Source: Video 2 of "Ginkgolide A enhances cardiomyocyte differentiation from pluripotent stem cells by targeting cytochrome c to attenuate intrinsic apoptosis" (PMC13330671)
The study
The authors direct human pluripotent stem cells (line CB0003 and a TNNT2-mCherry reporter line made from human pluripotent stem cells) stepwise through mesoderm, cardiac mesoderm and cardiac progenitors towards cardiomyocytes, using small molecules and growth factors in 2D culture on Matrigel. They add compounds from Ginkgo leaves and test what these do to differentiation and cell death.

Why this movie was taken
It is part of a concentration test of ginkgolide A (0 to 200 µM, present throughout differentiation). It shows a living culture on Day 5 at 150 µM; a companion movie shows 100 µM. Single panel, transmitted light (probably phase contrast), with no fluorescent marker visible; the greenish-grey tone does not report a marker. Which of the two lines was filmed is not stated. No clock or scale bar is visible in the frames supplied; frame interval, playback speed and magnification are not given.

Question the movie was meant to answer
How does the culture behave at this stage and concentration; is there any movement, and if so where and with what timing?

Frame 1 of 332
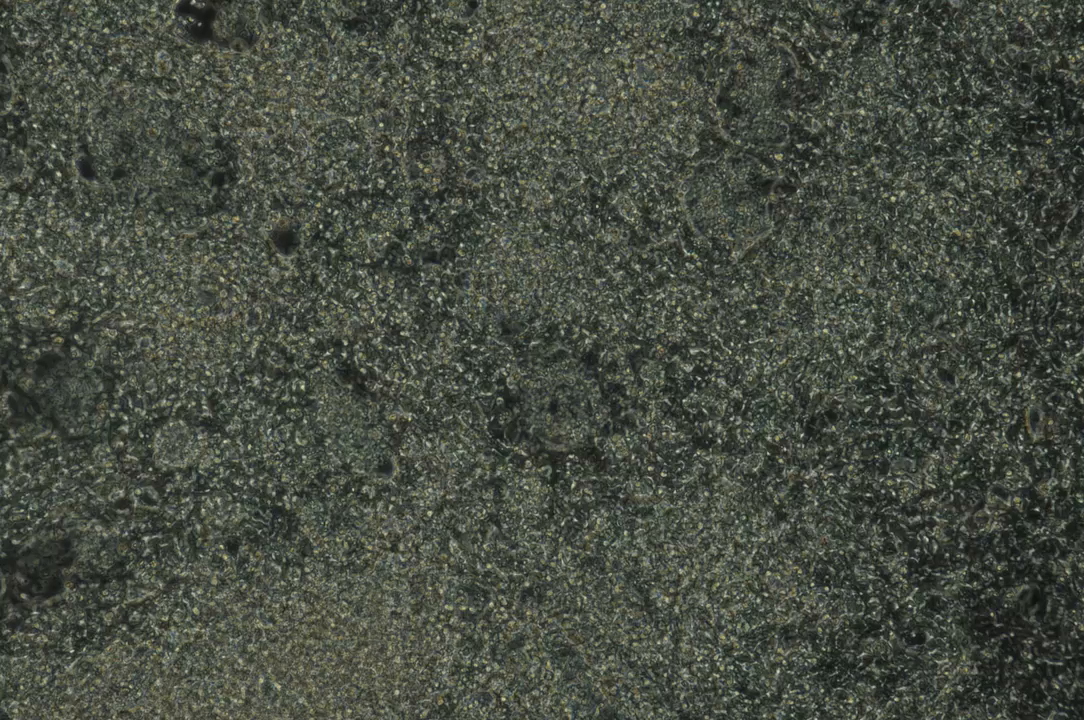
The culture is a confluent sheet of human pluripotent stem cell derivatives on Matrigel, five days into being pushed toward heart muscle. In standard protocols, timed WNT activation drives the cells into mesoderm, and WNT inhibition then steers them to cardiac mesoderm and progenitors. Cells that go on to become cardiomyocytes assemble sarcomeres, cycle calcium and couple through gap junctions, so neighbours contract together. In other work beating usually begins around days 7 to 10, so contraction here would be early. The test is whether cells kept in 150 µM ginkgolide A survive and whether any already contract, which would show as repeated, coordinated tugging of the sheet.

At this moment the cells still cover nearly the whole surface, with no large bare areas, which argues against wholesale death or detachment at this dose. The sheet is uneven: cells crowd into dense, granular, probably multilayered areas, while toward the right they lie more loosely, with short, bright, elongated outlines. The few dark clumps are probably dead cells or aggregates above the focal plane. Shape alone cannot identify progenitors or cardiomyocytes, no marker reports TNNT2 here, and one still frame cannot show whether anything is beating.

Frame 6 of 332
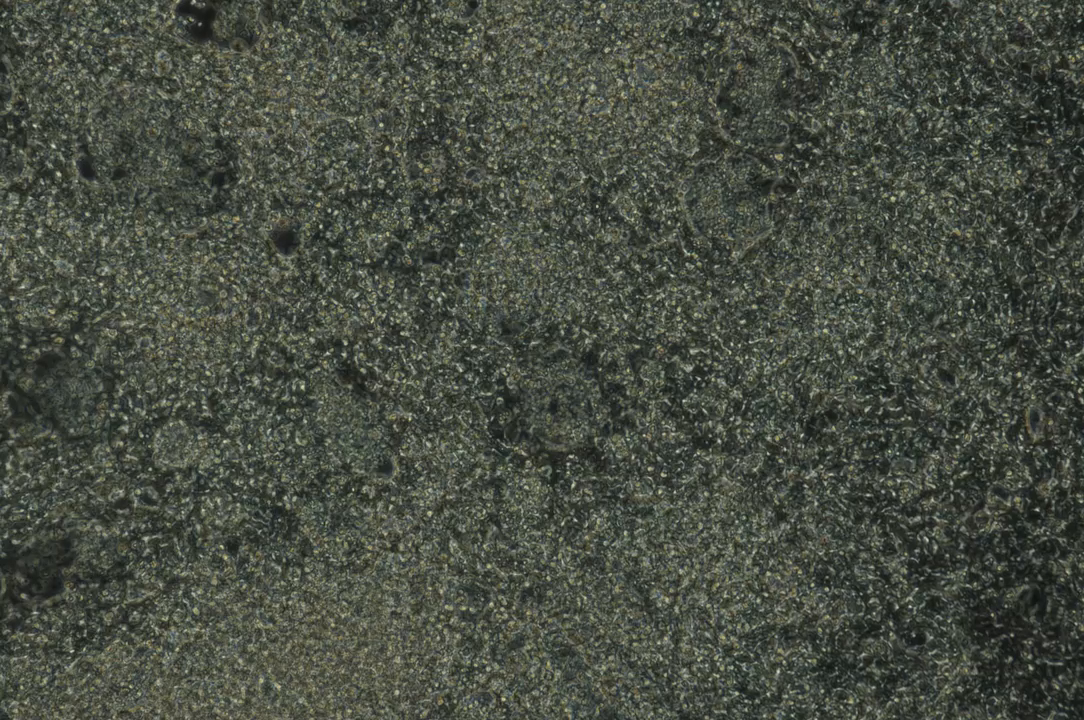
The first contraction of the recording begins at the very end of this stretch. Through frame 5 the sheet only creeps slowly and smoothly, which is most likely the last of the recoil from a beat that happened before filming. Between frames 5 and 6 the looser, elongated cells on the sparser side jump together toward the nearest border of the field, about seven times faster than that creep. The packed cells around the rounded cluster, on the opposite side, have stopped creeping and do not join in.

A sudden tug shared by neighbours, after a slow approach, is what attached cells do when sarcomeres shorten in or beside them. A knock to the dish or stage would move the whole field at once, so the local start argues for contraction. The direction suggests that the pulling cells lie at or beyond the border of the field and drag the looser cells toward them, but that is a guess. The step is far smaller than a cell's width, and a single movement does not yet show a rhythm.

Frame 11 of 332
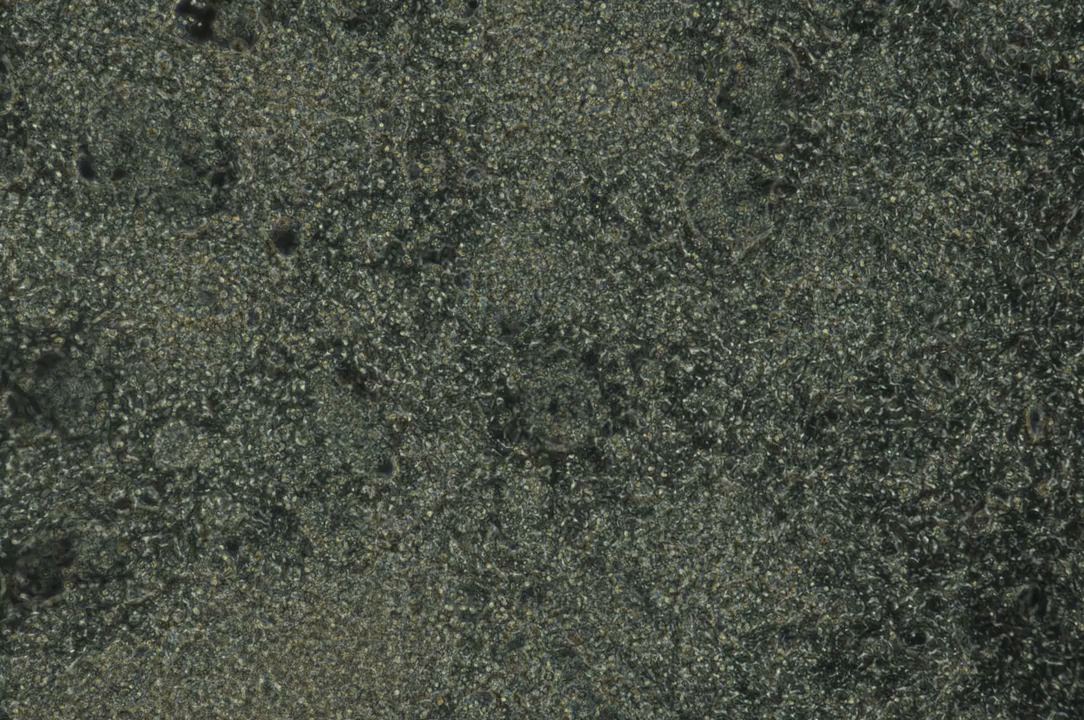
The contraction reaches its peak and crosses the sheet. The looser cells on the sparser side finish their pull by frames 7 to 8, then reverse and are drawn back the other way through frame 11. The packed cells around the rounded cluster, still until frame 8, begin to shift only then, about three frames after the looser cells, and in a different direction.

A simple elastic pull through a continuous sheet should be felt almost at once everywhere, so this ordered delay suggests that activation travels from one group of cells to the next, probably as an action potential and calcium wave passing through gap junctions. The reversal in the looser cells fits this too: cells first tugged outward by an early patch are probably pulled back when the cells further in shorten. Neither voltage nor calcium is imaged, and in other human stem-cell-derived heart cell sheets the order of movement did not always match the order of electrical excitation (PMC7511828). Movements this small are easily lost in the granular texture, so the sheet can look at rest when single frames are compared by eye.

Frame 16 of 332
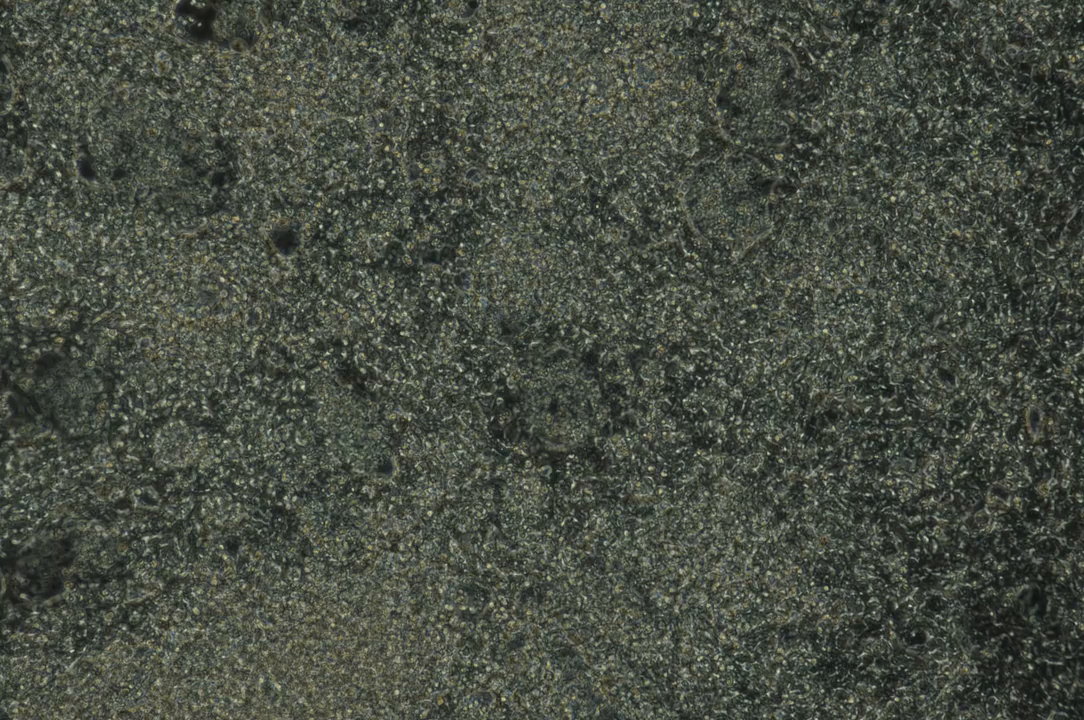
The contraction reaches the far corner of the field while the cells that moved first complete their reversal. Packed cells in the corner farthest from the sparser side shift between about frames 10 and 14, roughly six frames after the first tug. The looser cells meanwhile swing to the opposite end of their excursion by about frame 15, and the cells around the rounded cluster stay displaced before starting a slow return.

The sheet is therefore in different phases of one beat at the same time, as expected when cells are coupled but not triggered together. The whole swing of the looser cells is about a tenth of a cell's width, much larger than that of the packed cells. The packed, probably multilayered areas may be stiffer or hold fewer contracting cells. The movement shows that at least some cells at Day 5 have working, organised sarcomeres. It cannot show how many, because passive neighbours are carried along by the contracting ones.

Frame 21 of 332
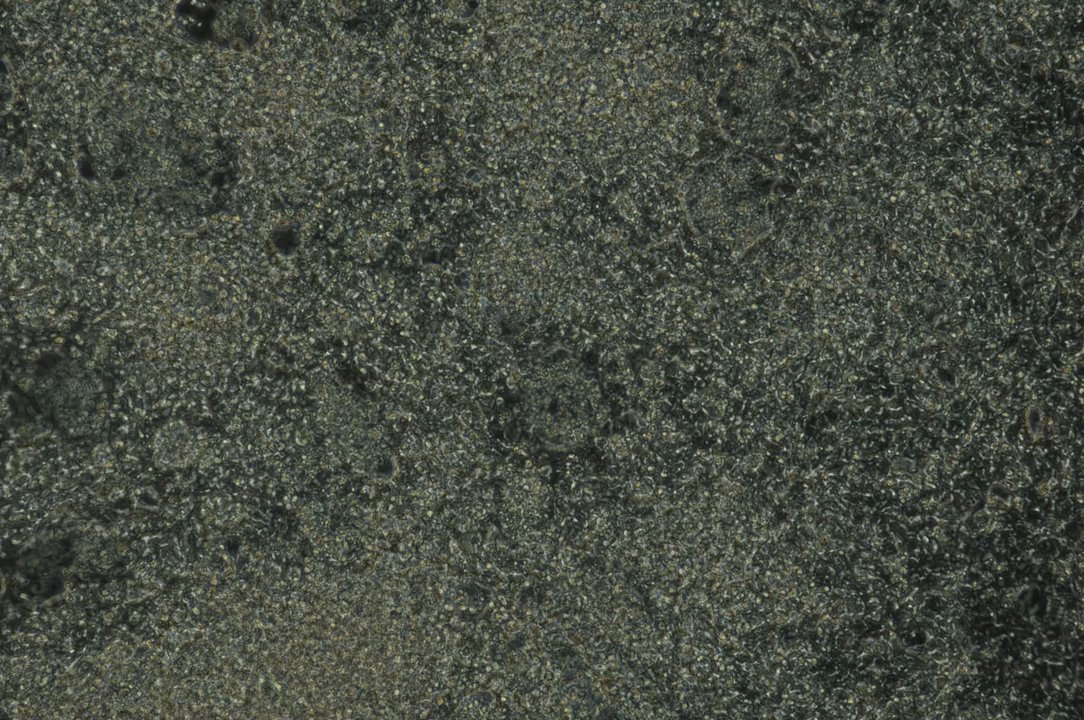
The sheet relaxes between frames 16 and 21. The looser cells drift back toward the position they held before the tug, and the packed cells around the rounded cluster return in their own direction, all far more slowly than the contraction came on. No new pull starts in this stretch.

Such an asymmetric cycle, with a fast shift and a slow return, is typical of heart muscle cells, in which calcium rises quickly and is cleared more slowly while stretched matrix and neighbours restore cell length. By frame 21 most of the recoil is complete and the cells are close to their starting positions, so the deformation is elastic and not migration or retraction of the sheet. This is one completed beat, and only its repetition would show that the culture has a pacemaker rhythm. The cells stay attached throughout, but so short a time says little about the dose of ginkgolide A.

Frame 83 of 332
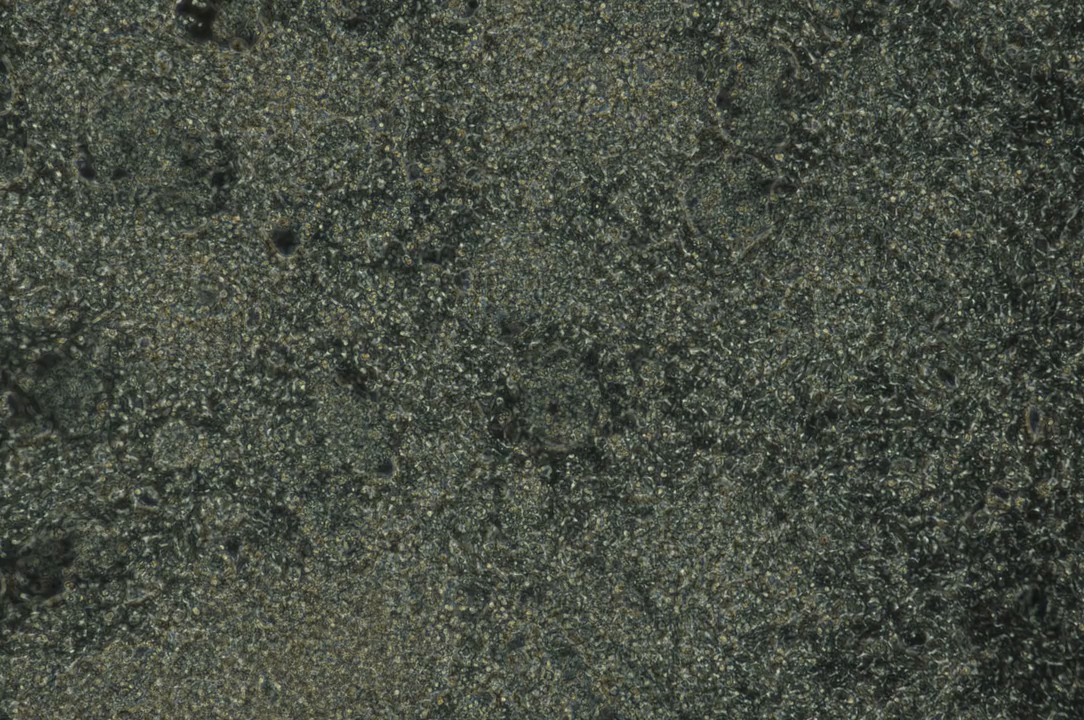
The culture now beats rhythmically. After the first beat, the looser cells on the sparser side are pulled again at about frames 25, 44 and 64, and the next pull is starting at frame 83. Each time they travel the same distance, about a tenth of a cell's width, and recoil before the next. The intervals are 19 to 20 frames, and the packed cells around the rounded cluster follow about four frames later on each beat.

A steady interval with equal strokes means that a pacemaker site, inside or outside the field, is triggering cells that are electrically coupled, though this movie does not locate it. In mouse embryos and stem cells, beating begins as sarcomeres assemble and calcium transients become fast (PMC5059139), so at least part of this layer has probably reached that stage by Day 5. If the recording was made near 30 frames per second the rate would be about 90 beats per minute, but the true frame rate is unknown. The sheet stays attached at 150 µM. Without an untreated culture, neither the beating nor its early onset can be credited to ginkgolide A.

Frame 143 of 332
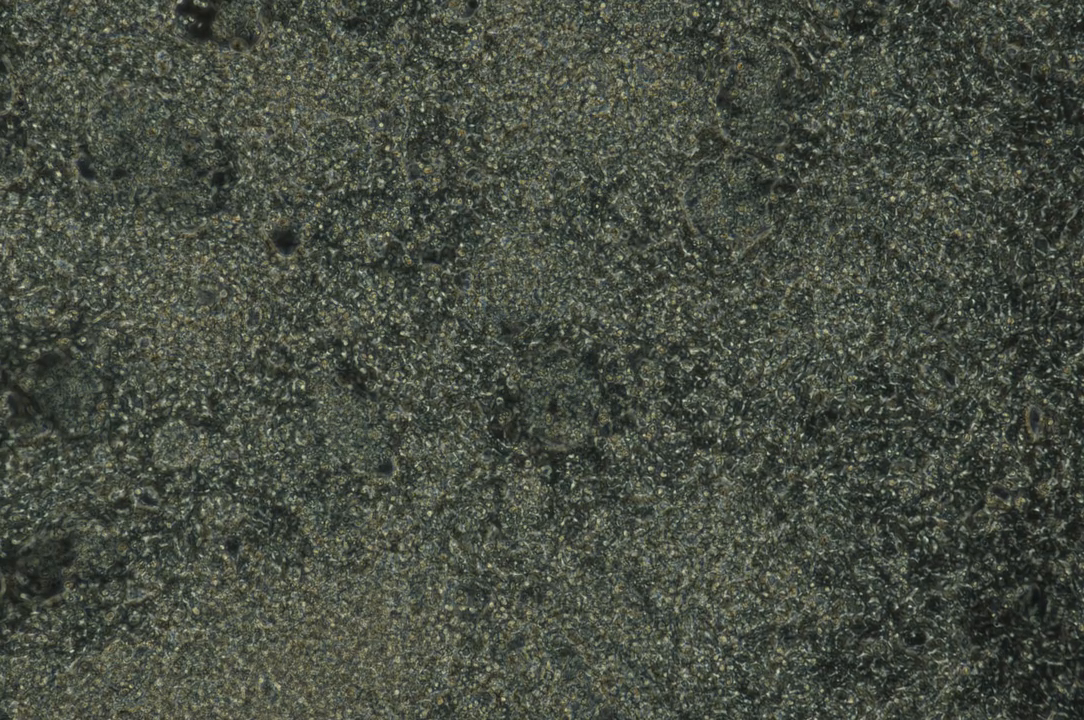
The rhythm continues without a missed beat. The looser cells are pulled at about frames 83, 103 and 124, and another pull is starting at frame 143. The spacing is again 19 to 21 frames and the stroke is unchanged. The cells between the central cluster and the sparser side follow about four frames after each pull, and the packed cells in the far corner about six.

Because the same order repeats on every beat, activation probably enters by the same route each time, from the sparser side toward the far corner. Competing pacemaker sites would make the order shift from beat to beat. The dark-cored central cluster itself barely moves, about a tenth as far as the looser cells, so it may be stiff, non-contractile or simply held in place by thick neighbours. The resting positions after each recoil are almost unchanged, with no new gaps, so the sheet bears the repeated pulling without tearing or detaching over this time.

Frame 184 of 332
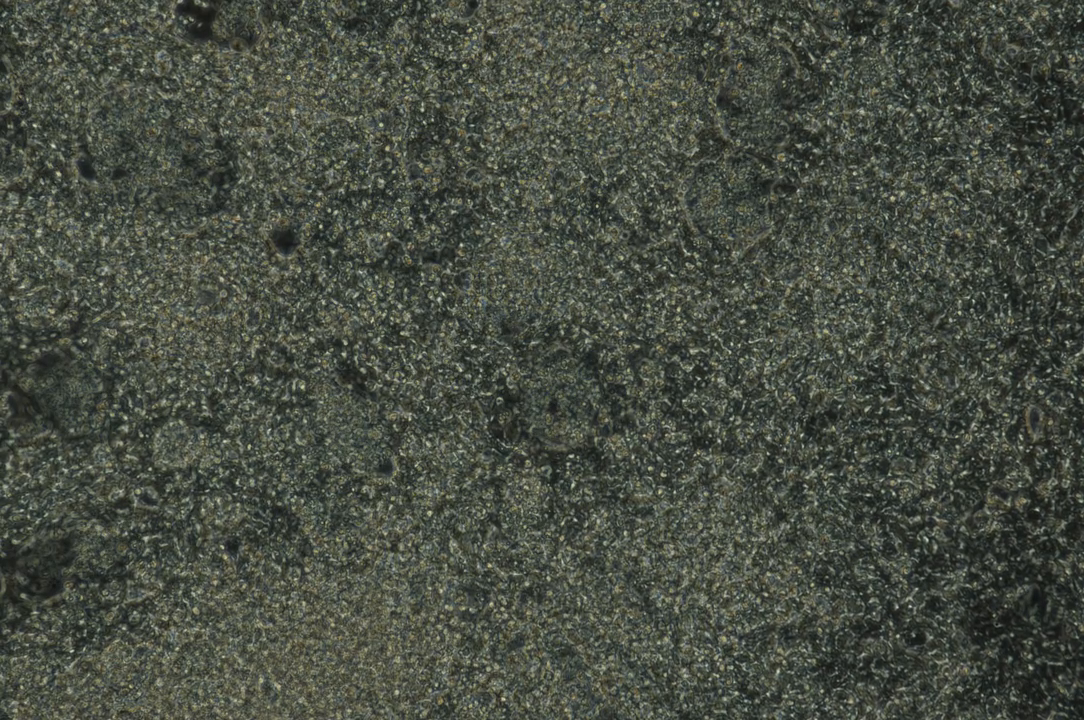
The sheet keeps beating past the midpoint of the recording. Contractions run through the looser cells at about frames 143 and 163, with the next starting near frame 183, and the resting layout returns after each. Beat spacing stays at 20 frames, with no pause or extra beat.

The pull does not shorten the whole layer evenly. Some patches on the sparser side and beside the central cluster draw together while neighbouring patches are stretched, then the pattern reverses. In another culture of human stem-cell-derived heart cells, regions that contracted alternated with dilating regions, taken to be weaker cells being pulled (PMC6203247). The same mixture of contractile and more passive cells probably exists here, as would be expected early in differentiation when not every cell has built myofibrils. No marker reports which cells those are. No slower migration, retraction or loss of cells appears beneath the beating.

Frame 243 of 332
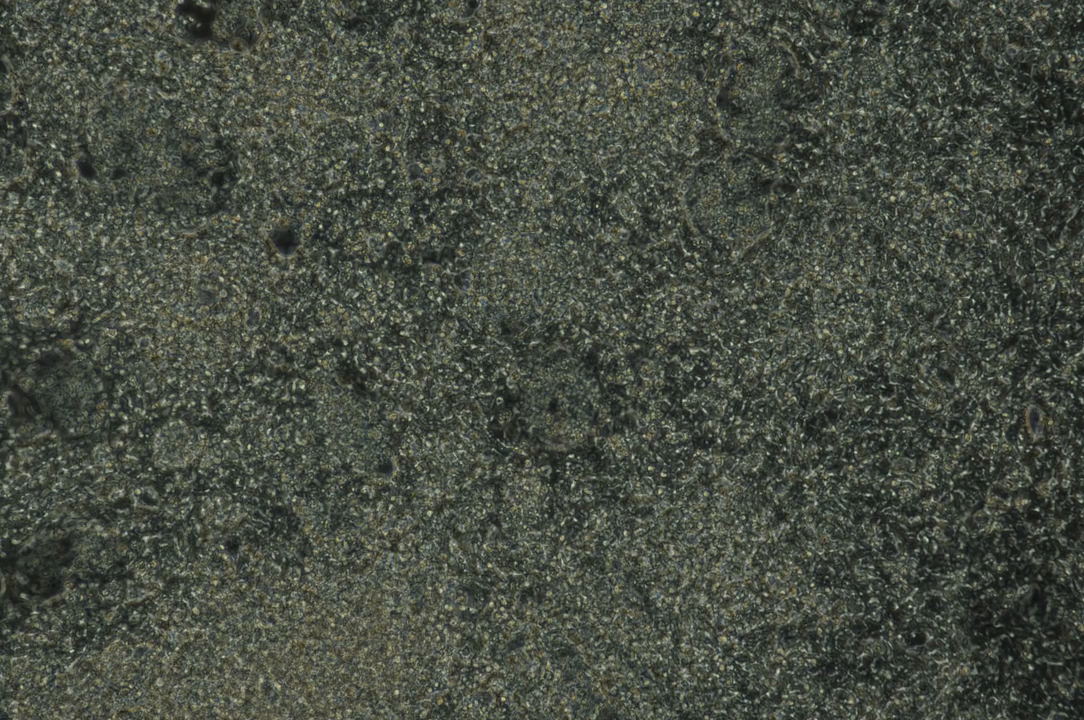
The culture goes on contracting at the same pace. The beat that began near frame 183 is followed by others at about frames 202 and 222, and another pull is starting at about frame 242. Intervals are again 19 to 20 frames, and the looser cells travel as far on each stroke as they did at the start. The cells around the rounded cluster and beside the central cluster still follow a few frames later, with smaller swings.

Constant rate and constant stroke suggest a stable pacemaker and calcium handling that recovers fully between beats. Failing or overloaded cells might instead show skipped, weakening or irregular beats, and none is seen. That gives no sign of acute contractile toxicity at 150 µM over the filming time, though slower death or altered fate would not show. The floating debris above the layer creeps steadily in one direction and does not follow this rhythm of pull and recoil, so it belongs to movement of the medium and not to the cells.

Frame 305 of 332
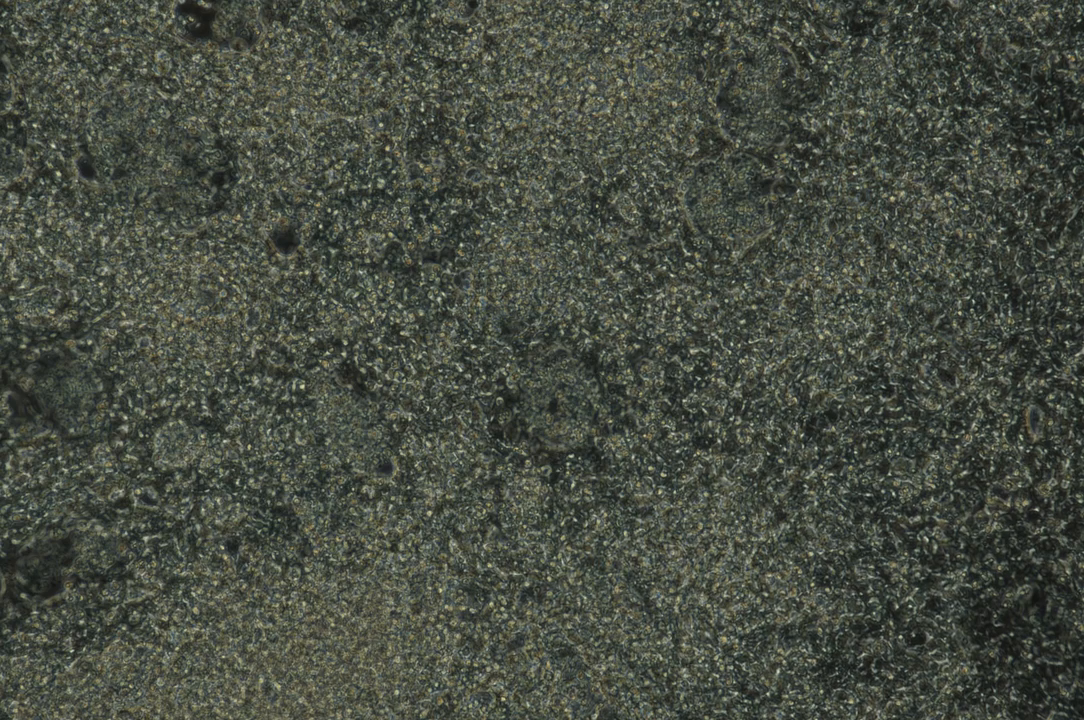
The beating persists into the last part of the recording. After the pull that began near frame 242, contractions cross the sheet from about frames 262, 282 and 301, with the same 19 to 20 frame spacing. At frame 305 the looser cells are already recoiling from the latest pull, while the cells beside the central cluster and those around the rounded cluster are only now making their shift, so the layer is again caught in different phases of one beat.

This repeated mismatch is the clearest evidence that the contraction passes across the sheet and is not a vibration of the dish, which would move all cells together. The looser cells make the widest swings, perhaps because fewer layers restrain them or because they lie nearest to the strongest contracting patch. Weak movement in the packed areas therefore does not prove that they hold fewer cardiomyocytes. The layer remains attached after many beats, but its long-term survival cannot be judged.

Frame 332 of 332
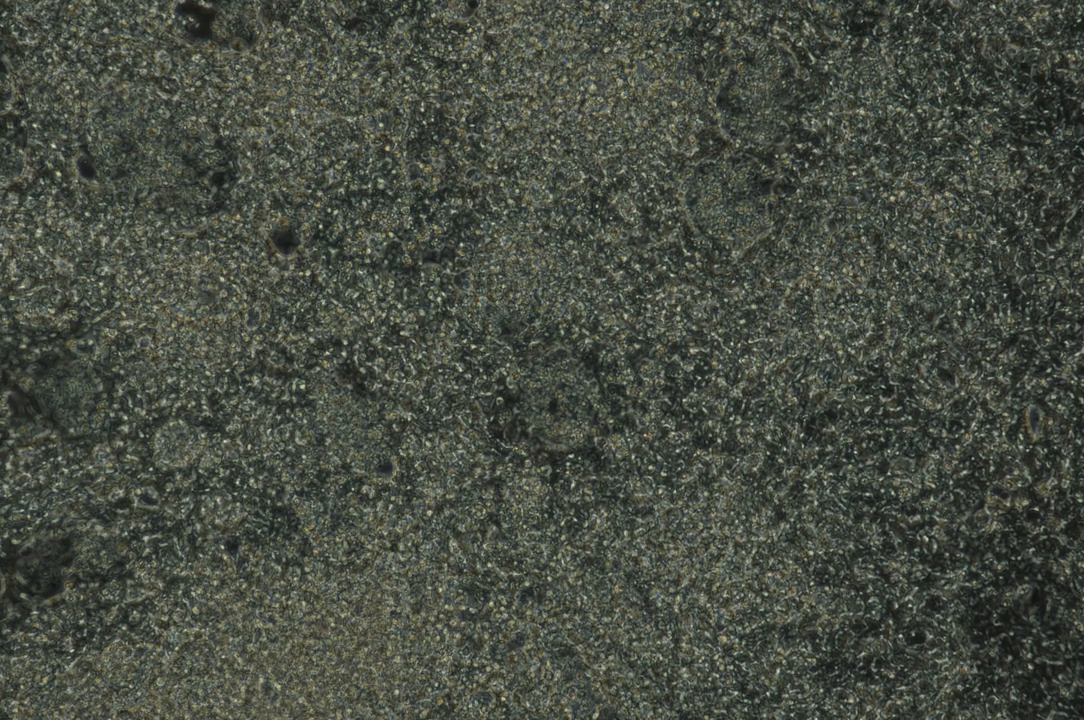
The culture is still beating when the recording ends. The looser cells finish recoiling from the previous beat, are pulled once more at about frame 321, reach their peak at 323 and have swung back the other way by frame 332. Their stroke matches the first beat of the movie, and the cells around the rounded cluster follow about four frames later, as before. The strongest movement lies in the looser cells on the sparser side. The dense cluster with the curved border moves much less.

Seventeen contractions have now passed, with a mean spacing of 19.7 frames and no missed beat, so at least part of this Day 5 layer holds working, coupled cardiomyocytes driven by a regular pacemaker. Progenitors without functional sarcomeres may be present as well, carried along by their neighbours. TNNT2 signal with calcium imaging would show which cells generate the force. The sheet remains attached at 150 µM ginkgolide A, but without an untreated culture filmed the same way, neither the rhythm nor the survival of the cells can be attributed to the compound.

